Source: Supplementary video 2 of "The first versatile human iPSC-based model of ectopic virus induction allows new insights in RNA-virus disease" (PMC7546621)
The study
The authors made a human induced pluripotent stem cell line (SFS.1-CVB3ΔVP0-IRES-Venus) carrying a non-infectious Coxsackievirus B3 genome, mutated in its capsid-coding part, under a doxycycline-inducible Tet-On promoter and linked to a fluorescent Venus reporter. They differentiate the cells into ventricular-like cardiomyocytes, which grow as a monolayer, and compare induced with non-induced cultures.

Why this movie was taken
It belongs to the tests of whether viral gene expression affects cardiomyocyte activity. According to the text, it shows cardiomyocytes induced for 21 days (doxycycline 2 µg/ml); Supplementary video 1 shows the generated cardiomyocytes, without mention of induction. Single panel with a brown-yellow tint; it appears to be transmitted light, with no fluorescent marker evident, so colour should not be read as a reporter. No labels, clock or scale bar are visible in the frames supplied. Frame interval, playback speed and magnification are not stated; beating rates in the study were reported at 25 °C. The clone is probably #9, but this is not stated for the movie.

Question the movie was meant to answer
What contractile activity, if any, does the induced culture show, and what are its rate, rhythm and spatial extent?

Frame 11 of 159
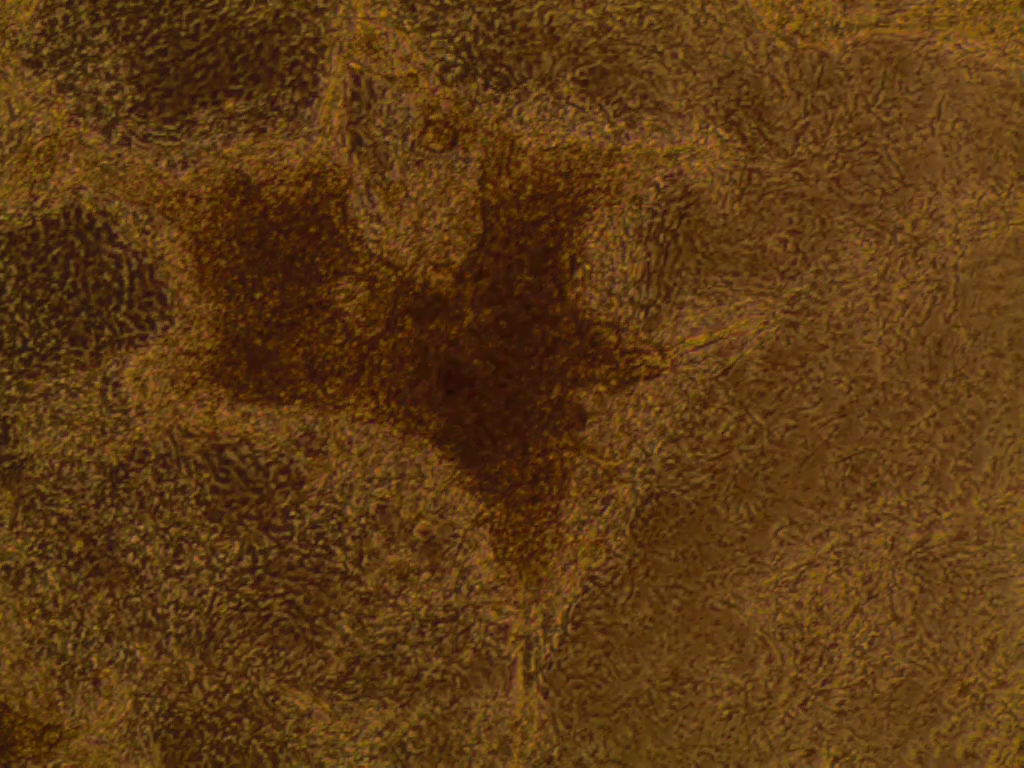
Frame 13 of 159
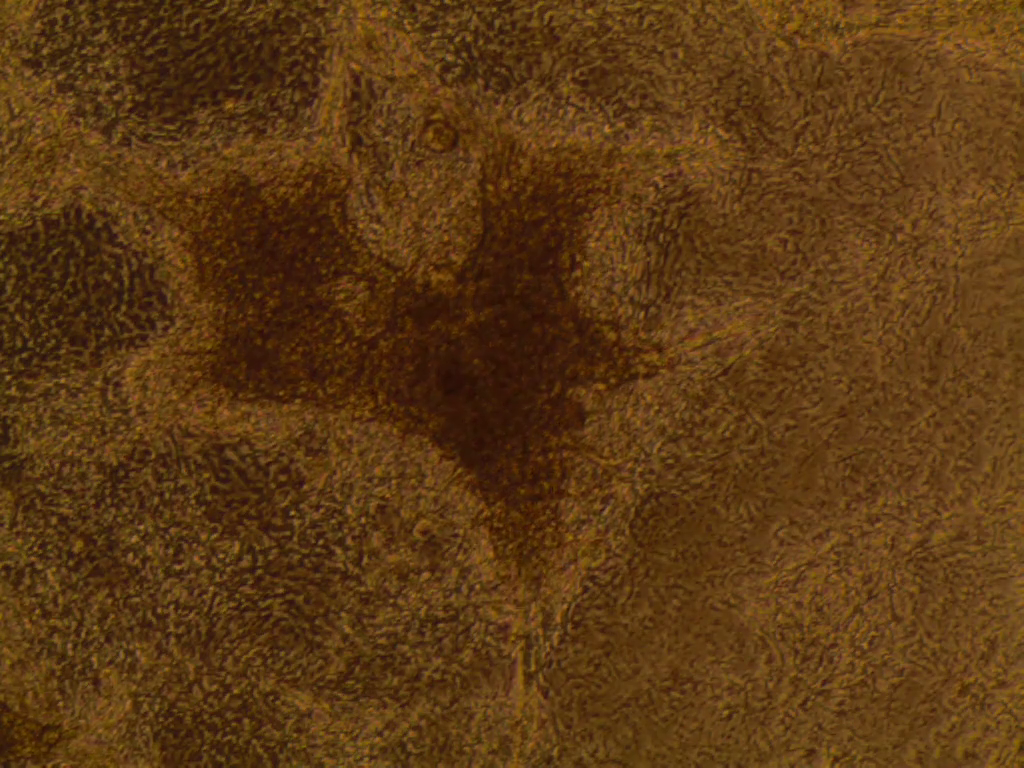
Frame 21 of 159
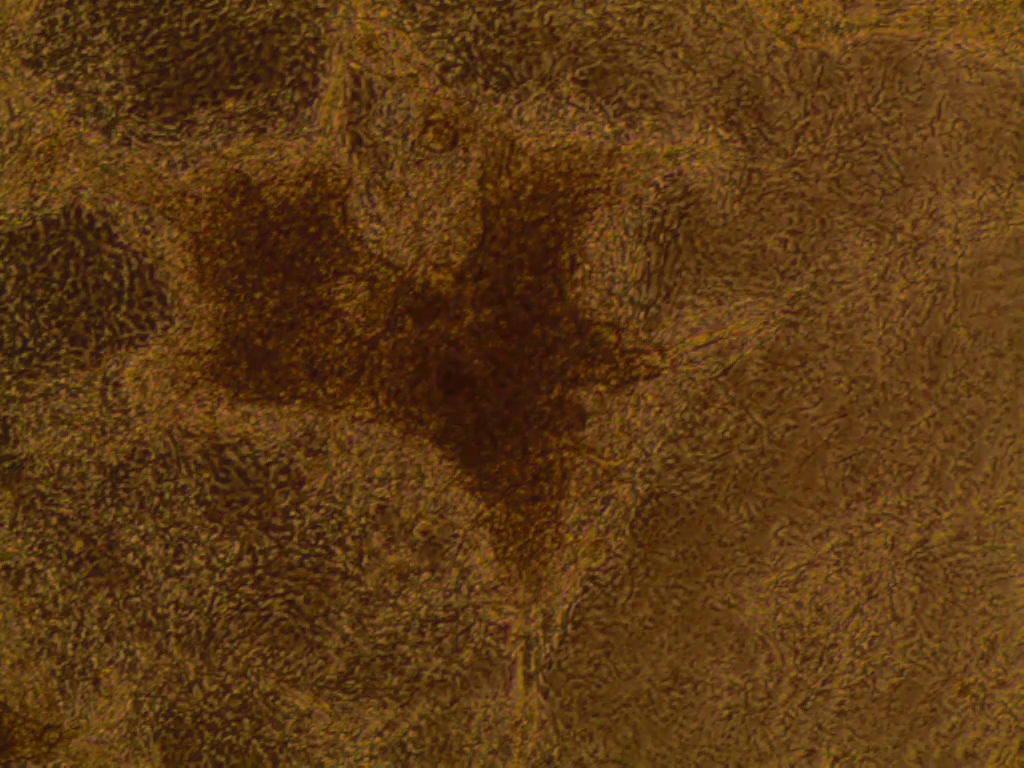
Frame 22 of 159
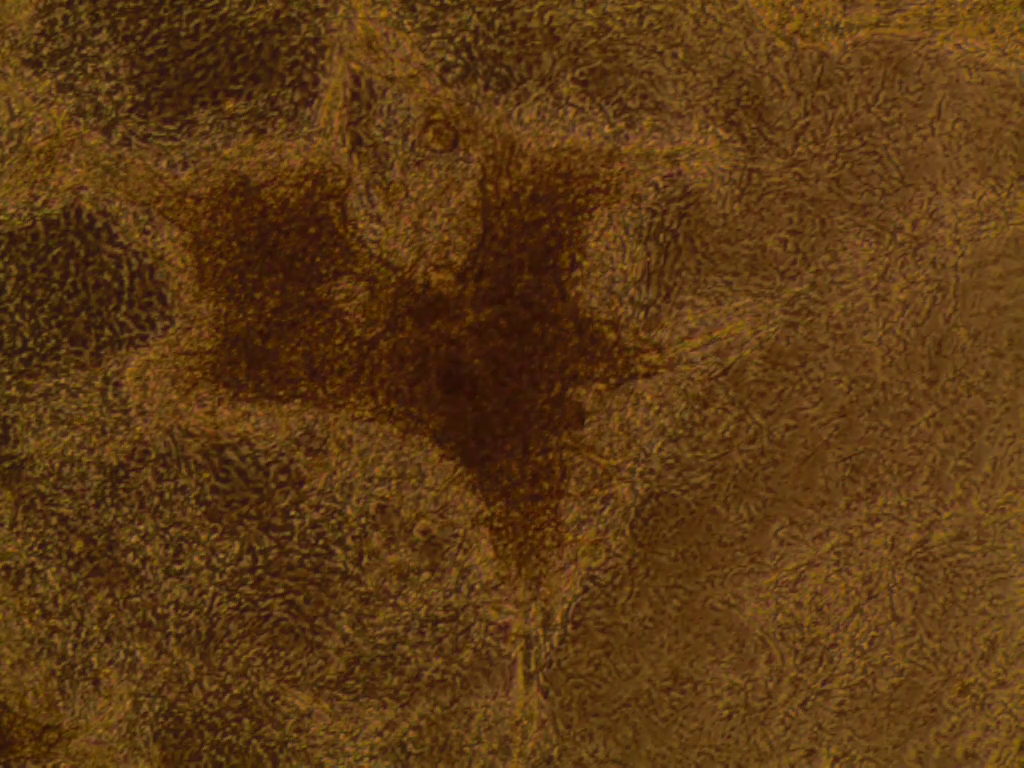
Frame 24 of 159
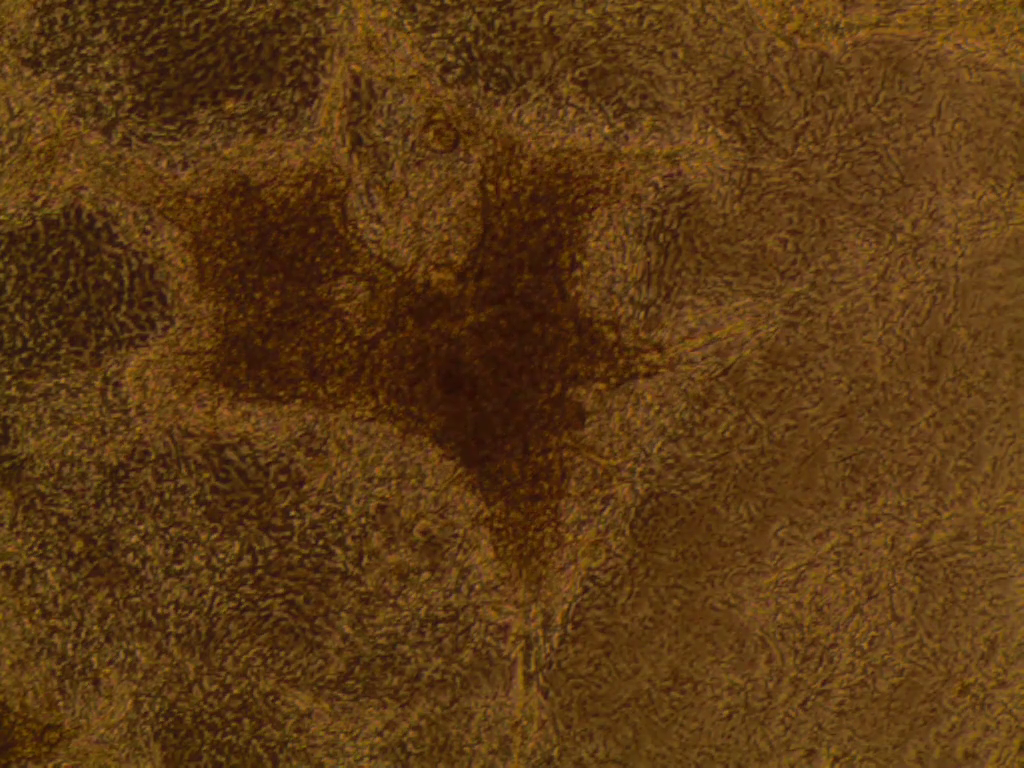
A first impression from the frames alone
Mechanical delay across the field is about half of the shortest beat interval, suggesting slow or detoured conduction. Seen: the main contraction of the mass begins at frames 13, 22, 102 and 155. The far margin moves at about frames 18, 27, 105-108 and just begins at 159, roughly 3-6 frames later, when the mass has largely recoiled. The shortest beat interval is nine frames, so the delay is about a third to over half of a beat cycle. It is longer still if counted from the first stirring of the lower-lobe side (frame 11 to about 18). This ratio does not need the unknown frame rate. Established knowledge: in well-coupled cardiomyocyte sheets, excitation normally crosses a microscope field in a small fraction of the beat cycle. Inference: propagation here may be unusually slow, follow a tortuous path through narrow ridges or outside the field, or pass as a calcium wave. Poor coupling, cooling, non-myocytes and viral protein effects are all possible causes. Slow mechanics of the margin could also lengthen the delay.

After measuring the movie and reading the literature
Heart-cell beat reaches one edge late
In one movie of heart cells expressing viral genes, all three complete beats move the main clump first and one edge of the field only a few frames later, once the clump has mostly relaxed; whether the electrical signal is slow, takes a detour, or has anything to do with the virus was not tested.

What cannot be said comes first: there is no voltage or calcium signal, clock, scale or matched patchy control, so slow conduction and a viral cause are untested. What follows concerns motion in one field.

The movie shows a thick, star-shaped clump of cardiomyocytes and four beats, starting at frames 13, 22, 102 and 155. In 3 of 3 complete beats the order is the same: lower lobe and bottom-left corner, the mass, then a strip at the top right (17-18, 27, 105). In the fourth, cut short, the strip is only partly displaced at 159 and the early lead is not seen. The strip moves 0.59-0.79 pixel against a quiet maximum of 0.03, yet at most 0.07 while the mass is contracted. When it moves, the mass retains 12-30% of its displacement, or 42% at its first stirring in beat 1.

Compression softens the numbers but does not create the order. Duplicated frames reduce the lag to two or three images, and unequal twitch lengths suggest an uneven clock. Yet other edge patches refresh on time while the strip remains at rest.

The 'half a beat' wording is narrower than it sounds. It is 0.33-0.56 of the 9-frame interval, the shortest of three; against 80 and 53 frames it is 4-9%. The better statement is that the strip starts when the mass has mostly recoiled.

The best inference is sequential activation of separate islands through slow tissue or a detour. The strip is displaced up and right, whereas the mass's nearer tip is pulled left and down, and tissue between stays nearly still, so simple dragging is unlikely. But this also means the strip is pulled by something outside the frame, so an ordinary-speed route out there stays open. Nearby tissue does follow the mass weakly, and contraction order can depart from excitation order (PMC7511828).

Supplementary video 1 beats regularly and its right third shows speed-phase shifts of 0.27-0.39 of a cycle in 4 of 4 time windows. The middle third partly runs the other way and one band is not above its null, so I claim spread, not one wave. Its induction and magnification are not stated; it is a caution, not a control.

The paper reports irregular beating, and none of its five figures plots propagation. Cluster-to-cluster delays are known in human iPSC layers (PMC7210299). What remains new is one filmed example in a CVB3-expressing culture.

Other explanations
1. Wave reaching the margin by a route outside the frame at ordinary speed, or the margin belonging to an outside island: about 22%. For: displacement towards the frame edge; corner and edge tissue moves. Not testable in this field.
2. Nearly synchronous excitation with local differences in excitation-contraction delay or slow mechanics: about 13%. For: PMC7511828 maps excitation with 1 ms isochrones and finds varied contraction delay. Against: the lag is about as long as a contraction (4 of 4 margin onsets with the mass at 12-42% of peak). Needs voltage mapping.
3. Codec or duplicated frames creating the order: about 4%; the exact frame count is certainly softened by them. For: duplicates and nearly frozen frames. Against: edge patches used as positive controls update on time; repeated in 3 of 3.
4. Passive pull or rebound: about 4%. Against: at most 0.07 px at mass peak; the gap at x 690-750 stays below 0.07 px; the margin holds its position for 4 frames in beats 2 and 3. For: weak passive motion nearby, and rebound would also point away from the mass.
5. Chance order of independent pacemakers: about 1%; three beats only.
6. Calcium wave: about 1%; no scale or clock to exclude it.

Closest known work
PMC7210299 (opened) is nearest: human iPSC cardiomyocytes transferred late group into clusters, and passage between clusters delays the wave. Same: clusters and delays. Differs: optical mapping, no viral construct. Left as new: only that a similar order is visible as motion in one CVB3-expressing culture.
PMC6438583 (opened): delays and detours in rat layers with about 66-70% non-conducting cells; speed halves.
PMC3123623 (opened): fibroblasts between myocytes add about 0.7-11 ms.
PMC7511828 (opened): contraction order can depart from excitation order.
PMC5339708 (opened): 35-120 mm/s in hESC cardiomyocytes.
PMC4452796 (opened): regular reentry with slow zones in rat layers.
PMC8472939 (opened by keyword): CVB3-infected human cardiomyocytes; no conduction measurement in the passages returned.

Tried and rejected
Frames 61 and 129: brightness change without tracked motion, not beats. Still control patch: no beat. Codec lag as source of the order: rejected with two edge patches as positive controls. 'No motion in the gap': narrowed, since some tissue by the arm moves 0.12-0.18 px with the mass. Speed in mm/s: not given, no clock or scale. A rotor in Supplementary video 1: not claimed, because contraction and passive stretch could not be separated.

